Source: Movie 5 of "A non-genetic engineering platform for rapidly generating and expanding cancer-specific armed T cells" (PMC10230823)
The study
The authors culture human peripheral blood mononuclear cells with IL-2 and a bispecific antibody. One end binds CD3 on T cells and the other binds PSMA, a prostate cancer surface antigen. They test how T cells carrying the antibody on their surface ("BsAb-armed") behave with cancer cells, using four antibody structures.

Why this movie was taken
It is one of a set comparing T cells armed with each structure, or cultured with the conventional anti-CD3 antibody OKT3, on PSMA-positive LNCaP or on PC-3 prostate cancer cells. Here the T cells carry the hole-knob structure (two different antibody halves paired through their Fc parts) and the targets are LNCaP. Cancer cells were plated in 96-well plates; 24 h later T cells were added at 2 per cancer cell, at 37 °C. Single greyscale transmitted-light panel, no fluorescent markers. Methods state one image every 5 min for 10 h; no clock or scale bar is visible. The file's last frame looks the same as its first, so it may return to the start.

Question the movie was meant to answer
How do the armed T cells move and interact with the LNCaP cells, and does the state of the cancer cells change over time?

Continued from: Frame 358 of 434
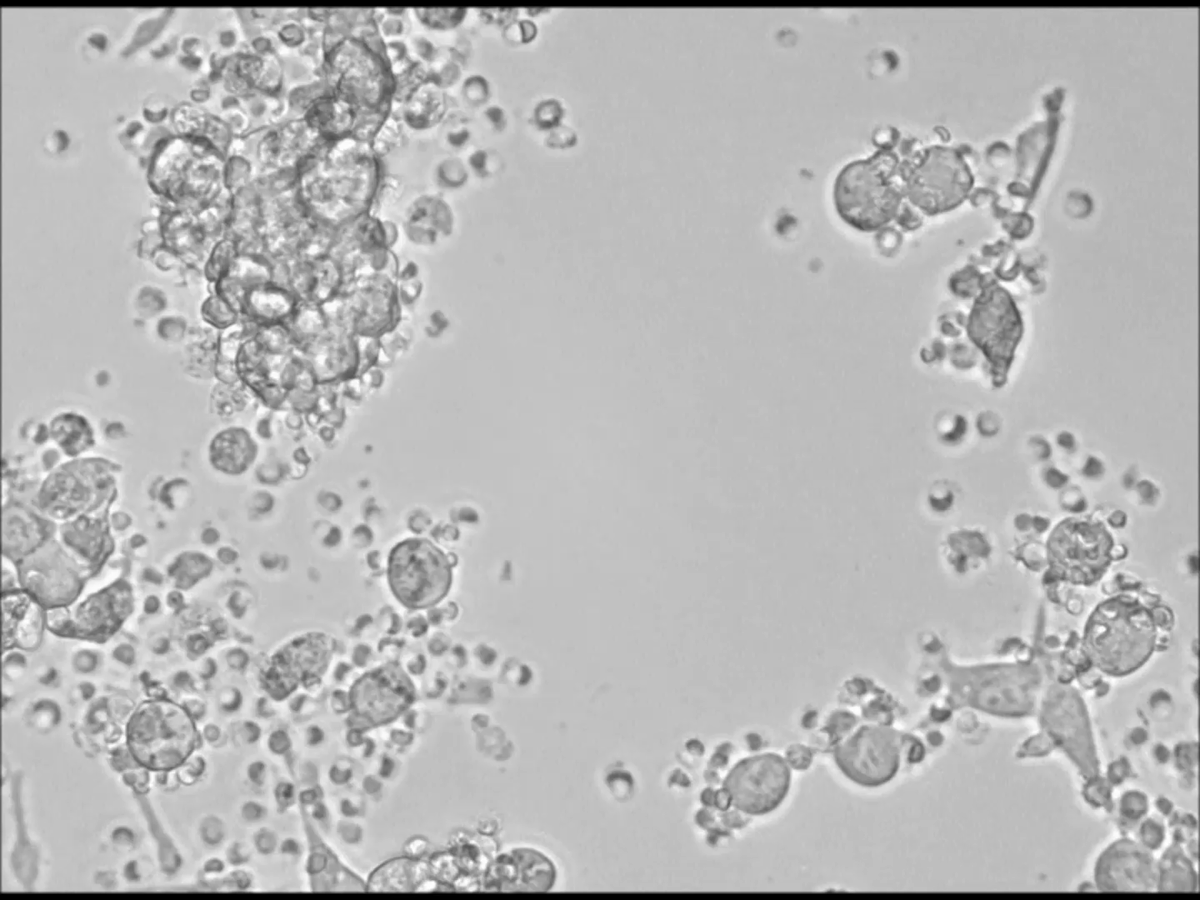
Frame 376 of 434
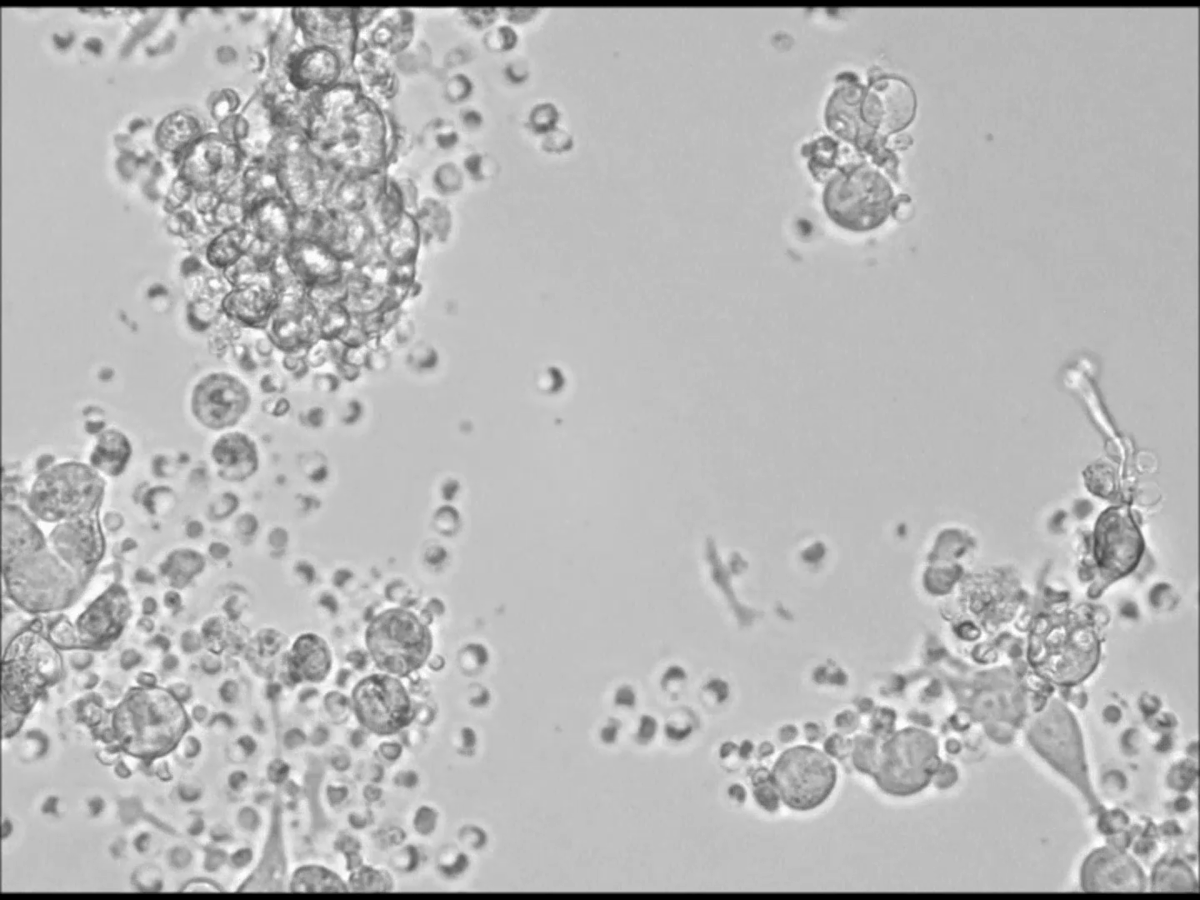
The bipolar spindle loses its last hold on the substrate. Its body first swings upward, out of focus, then hangs again below the slender upper process with lymphocytes attached, so a tether has held throughout. Finally, within about 5 min, body and process drop together beside the lower network, with thin-walled balloons along the tether. The balloons suggest failing membrane, which strengthens the case for death, though they could be picked-up debris.

The right-hand corpse moves against its vacuolated neighbour, and by the end a pale granular ghost lies in its place, probably the corpse itself after membrane rupture; the neighbour is packed with round bodies. The spread junction cell looks faint and granular at the end, but debris and softer focus lie over it, so lysis cannot be inferred, while the smooth tapered cell below stays anchored. A nearby round cell briefly lengthens, then rounds again, so it still probably has working actin.

The strand compacts further, and a granular ball appears abruptly beneath it, shed or drifted in. The triangular cell rounds into a smooth ball against the rounded teardrop cell, so it has lost adhesion but is not shown to be dead. The small dark ball near them comes instead from a neighbouring granular body that condenses.

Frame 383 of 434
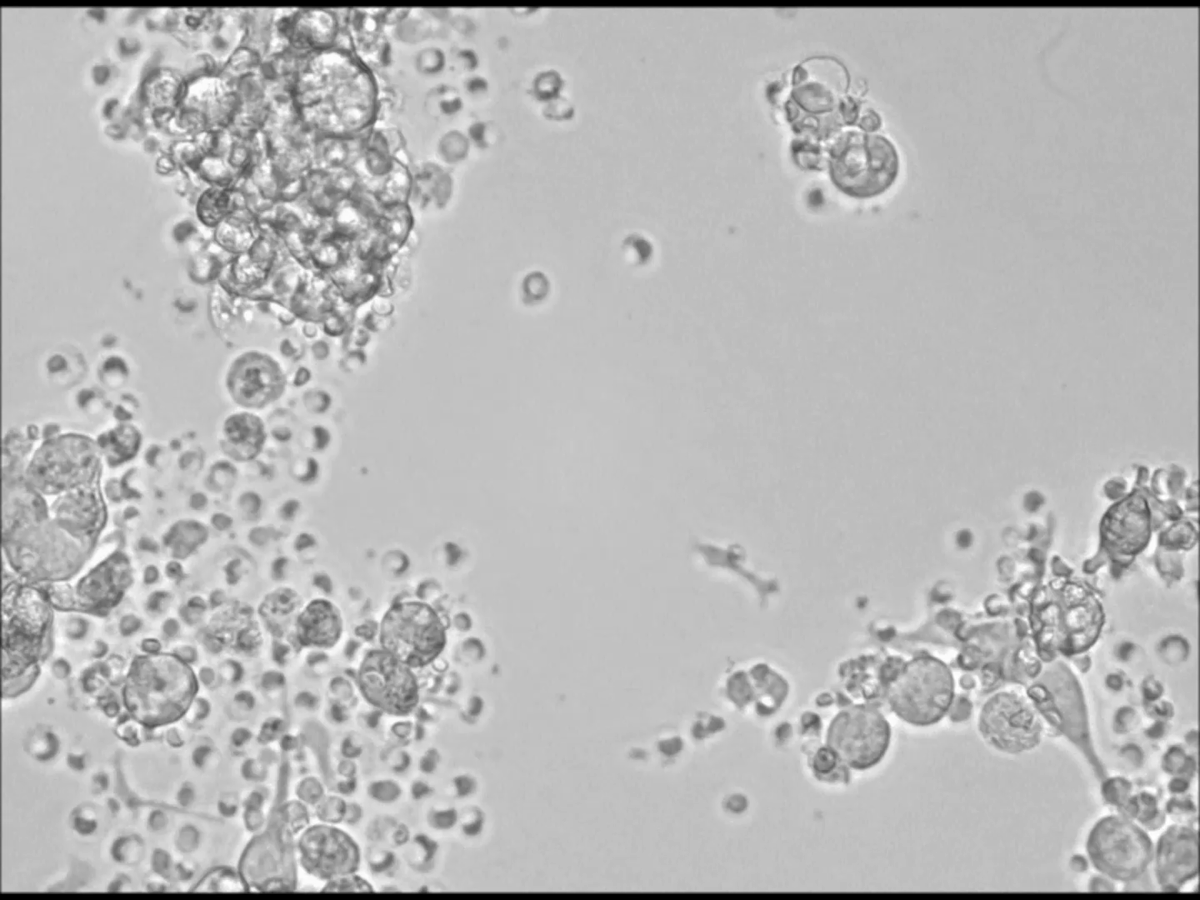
The LNCaP cells are now mostly rounded or dead, but the junction cell of the lower network proves to be still spread: it shows a clear outline and a lateral process, then narrows somewhat, so its membrane has not failed. The tapered cell beside it also stays anchored.

The bipolar spindle's corpse loses its long upper tether and swings onto its side within about 5 min, then turns upright again under more lymphocytes and debris, as a loosely held body would. A pale granular ghost seen above the vacuolated corpse is later replaced by one below it, so drift is more likely than fresh lysis. The balloon cluster first merges into fewer smooth envelopes, then shows a thin shell around a dark body, fitting continued membrane breakdown.

Two smooth, rounded lower-network cells come together, probably pulled by lymphocyte bridges or carried by flow. The strand stays compact, with a pale vacuolated blister along its lower margin.

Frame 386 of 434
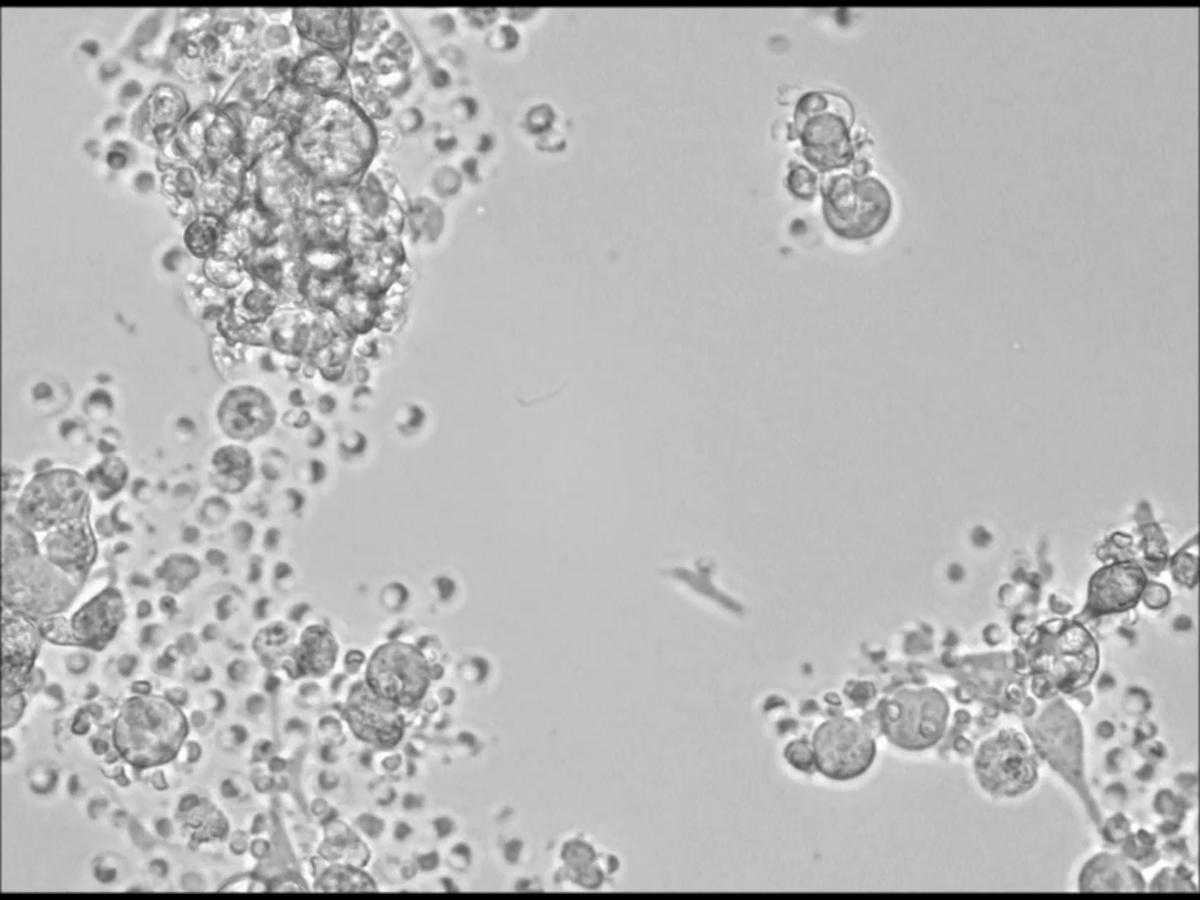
The LNCaP cells are mostly dead or detached by now, so this interval is largely rearrangement of loose material by drift rather than fresh killing. In one abrupt, field-shifted step, a pale granular ghost leaves its place beside two small rounded cells in the lymphocyte field and a similar one appears farther down, and a small clump near the lower network is gone. Two free lymphocytes also leave the gap.

The bipolar spindle's corpse tilts from upright toward horizontal, sheds some attached debris and hangs by a tapered link to the vacuolated corpse. This tether is probably passive, not renewed adhesion. In the balloon cluster, the flattened body inside the thin shell becomes rounder, through further swelling or rotation.

The junction and tapered cells of the lower network stay anchored, so some targets still resist. A small elongated body in the gap straightens and shifts; it could be a crawling lymphocyte or a fragment. The strand holds its compact form and lower blister.

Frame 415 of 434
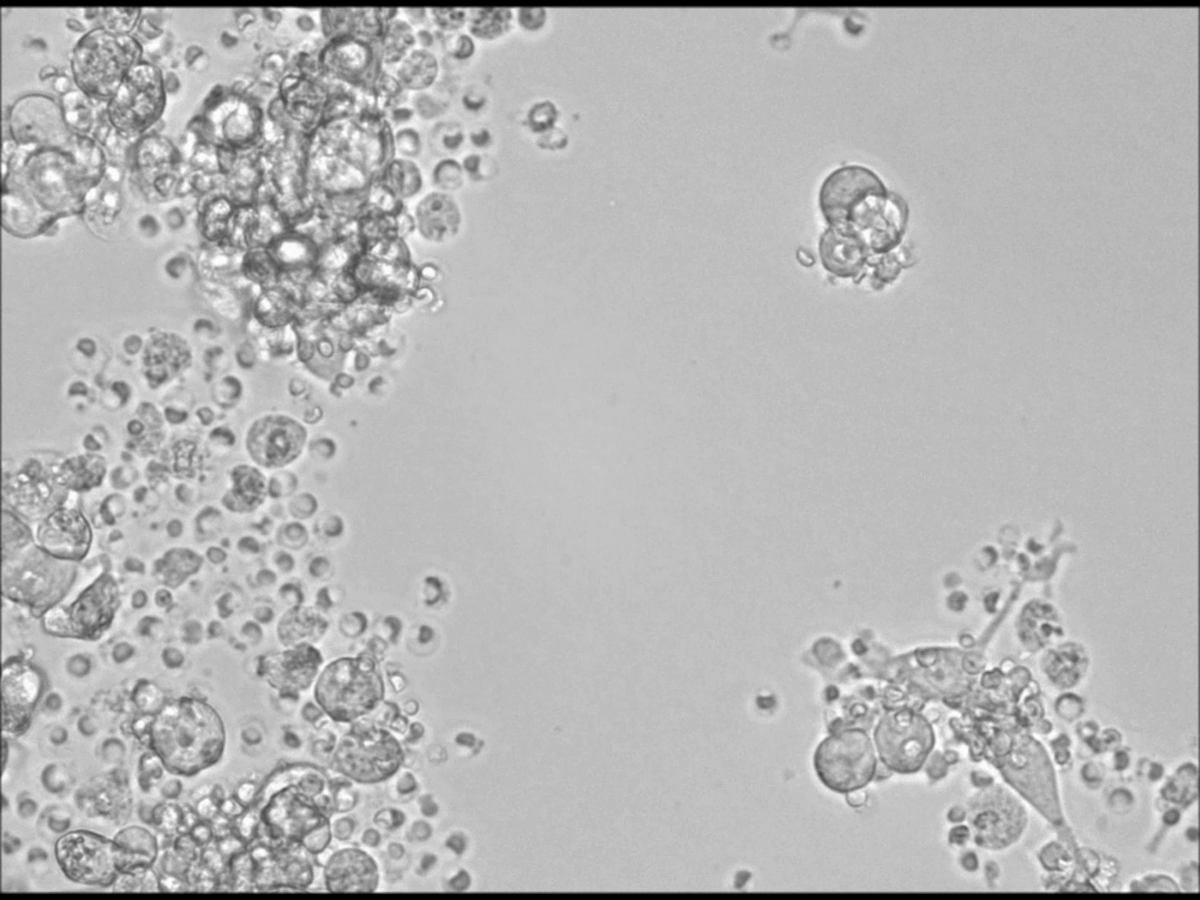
The LNCaP cells that still resist are few, but the junction cell of the lower network shows it is alive: it spreads and sends a long process with a branched tip past its lymphocytes, which requires working actin and adhesion. Beside it, the bipolar spindle's corpse drifts off, confirming its tether was passive. Smooth round bodies take the vacuolated corpse's place, then abruptly give way to a ragged clump, with two granular ghosts nearby. Membrane rupture would fit, though displacement by drift remains possible. The tapered cell stays anchored.

In the sheet opposite, an upper cell loses its smooth outline and turns coarsely granular, probably lysing, and its neighbours separate. A spindle in the lymphocyte field first broadens, then vanishes under a granular, lymphocyte-rich mass; it may have collapsed or been covered.

Loose remains keep moving: vacuolated masses arrive beside the compact strand, the balloon cluster folds into a tighter group, and the elongated body leaves the gap. Granular ghosts below the strand largely persist, as dead cells would.

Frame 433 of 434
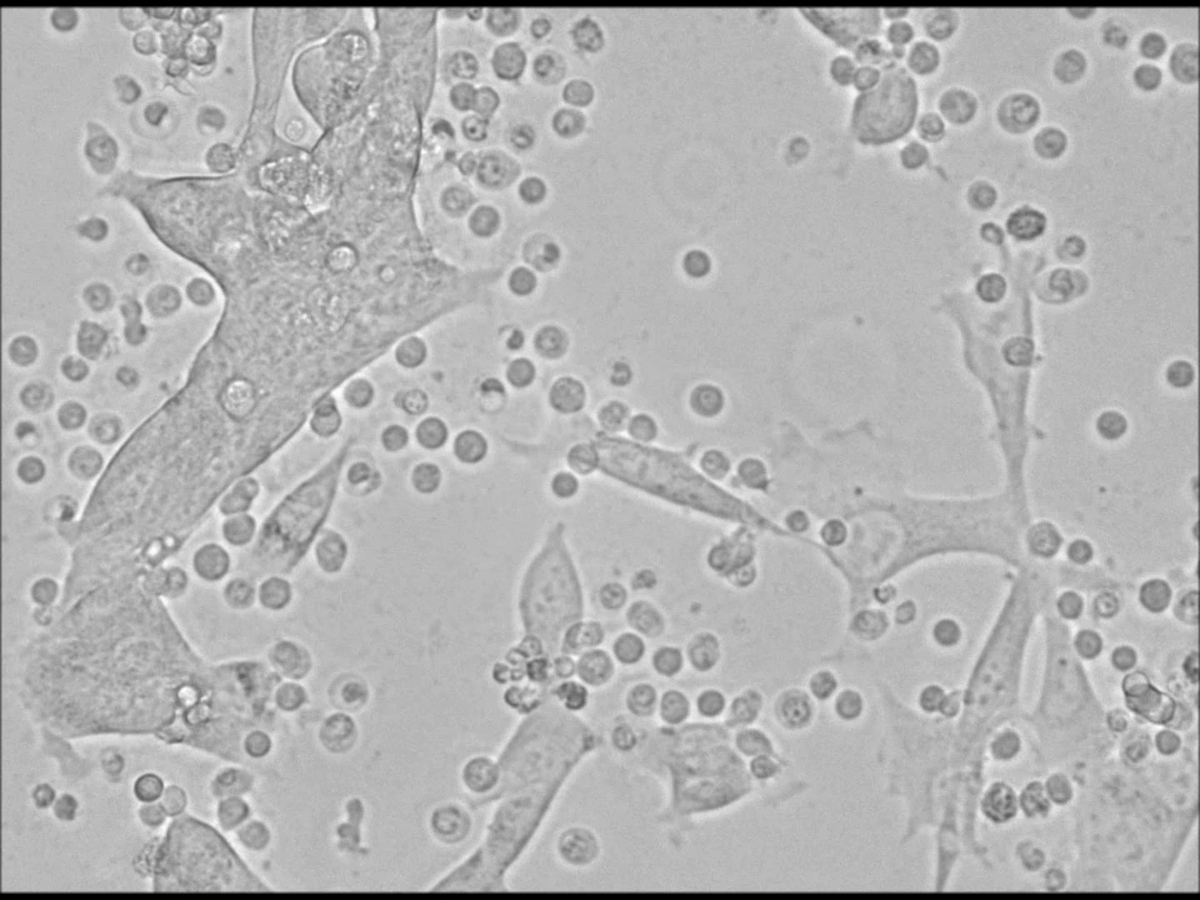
The armed T cells' last clearly resisting LNCaP cells lose their hold before the movie restarts. The junction cell first keeps its branched process and lateral corner, flattening into a sharp-edged sheet. Then, in one abrupt step, its body is gone into the lymphocyte-rich clump below, leaving a star-shaped remnant at the old process tip and a ragged scrap at the corner. Pieces left at its anchor points suggest that cortical contraction tore the body from adhesions that still held. The tapered cell narrows, then is no longer distinguishable in that clump. Lysis of either cell is not visible. The balloon cluster and compact strand persist, but a focus change brightens their interiors, so new swelling cannot be judged.

The spread strand and scattered round lymphocytes now showing are the opening scene, not recovery. Across the run, nearly all visible targets went from anchored to rounded, ballooned or detached, unevenly and sometimes reversibly. This fits T cell killing, though without targets-only or unarmed controls here it cannot prove PSMA dependence.

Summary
Lymphocytes armed through CD3 can use the antibody's other half to grip PSMA on LNCaP cells. In other work this bridge triggers receptor signalling and perforin/granzyme release. The file holds 120 successive images before it restarts, each repeated for 3-4 frames, which fits one image every 5 min for 10 h; each abrupt step is therefore one 5-min interval.

At the start, most targets are spread and many lymphocytes lie free. By about 1.3 h (frame 55), lymphocytes cluster on targets and the first cells contract; two network cells round within 20 min and then respread. From about 2.5 to 4.2 h (frames 109-181), isolated targets collapse and bleb beneath lymphocytes, though one rounded cell divides and another temporarily respreads. By about 5-6.3 h (frames 221-275), corpses balloon and drift, probably through membrane failure and lost adhesion. One target takes about 3.7 h from collapse to a pale ghost (frames 55-214). The strand bunches, then separates from its neighbouring sheet near 8 h (frame 350). The bipolar spindle collapses near 8.2 h (frame 358), and the last clearly anchored cells lose their hold just before 10 h. Frame 433 is the restarted opening scene.

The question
The movie answers this partly. Armed lymphocytes go from scattered to clustered on LNCaP cells and stay attached for hours (frames 1, 55, 181). They stay mostly rounded; crawling paths cannot be followed securely at 5-min spacing, and drift carries whole corpses across the gap (frames 232-239). Cancer cell state clearly changes: spread cells contract, round, bleb, balloon or detach (181, 221, 325, 358), unevenly and sometimes reversibly. This fits T cell killing, but without a death marker the number killed is uncertain, and NK cells in the cultured blood cells could contribute.

Companion movies give useful contrast. In the file listed as Fab-scFv on LNCaP, similar targets remain largely spread to the end while lymphocytes elongate, so imaging alone need not cause collapse. The file listed as unarmed T cells on PC-3 instead shows similar targets collapsing into clumps, and the file listed as unarmed T cells on LNCaP shows large granular cells like those in the hole-knob/PC-3 file. File names and captions may therefore be out of step, and which antibody structure this movie shows is uncertain. Neither PSMA dependence nor an advantage of the hole-knob structure can be concluded.

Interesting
1. Lymphocytes still ring ballooned corpses hours after collapse (frames 181, 325, 358). Bispecific adhesion may delay release and limit serial killing. The persistent ring is clear; whether the same cells stay is not. Track individually labelled T cells with a target death dye, comparing antibody affinities.

2. Rounding can be reversible: a target respreads by frame 153, then collapses by 181; the junction cell resists until the end. Damage may have to accumulate over several hits: in melanoma cells, perforin damage decays with a half-life near 57 min and repeated hits add up to death (PMC8410835). PSMA and survival proteins may also vary between cells. Confidence is moderate. Image calcium influx, caspase activity and PSMA level in each target, counting contacts.

3. The strand gathers into lobes before separating from its sheet (frames 275-350), and the final tear takes about 5 min. Substrate adhesion may fail before cell-cell junctions, so injury to some cells could pull neighbours loose. The bunching is secure, the mechanism a guess. Image labelled E-cadherin, paxillin and a death dye, with and without T cells and a myosin inhibitor, checking that the inhibitor does not impair killing.

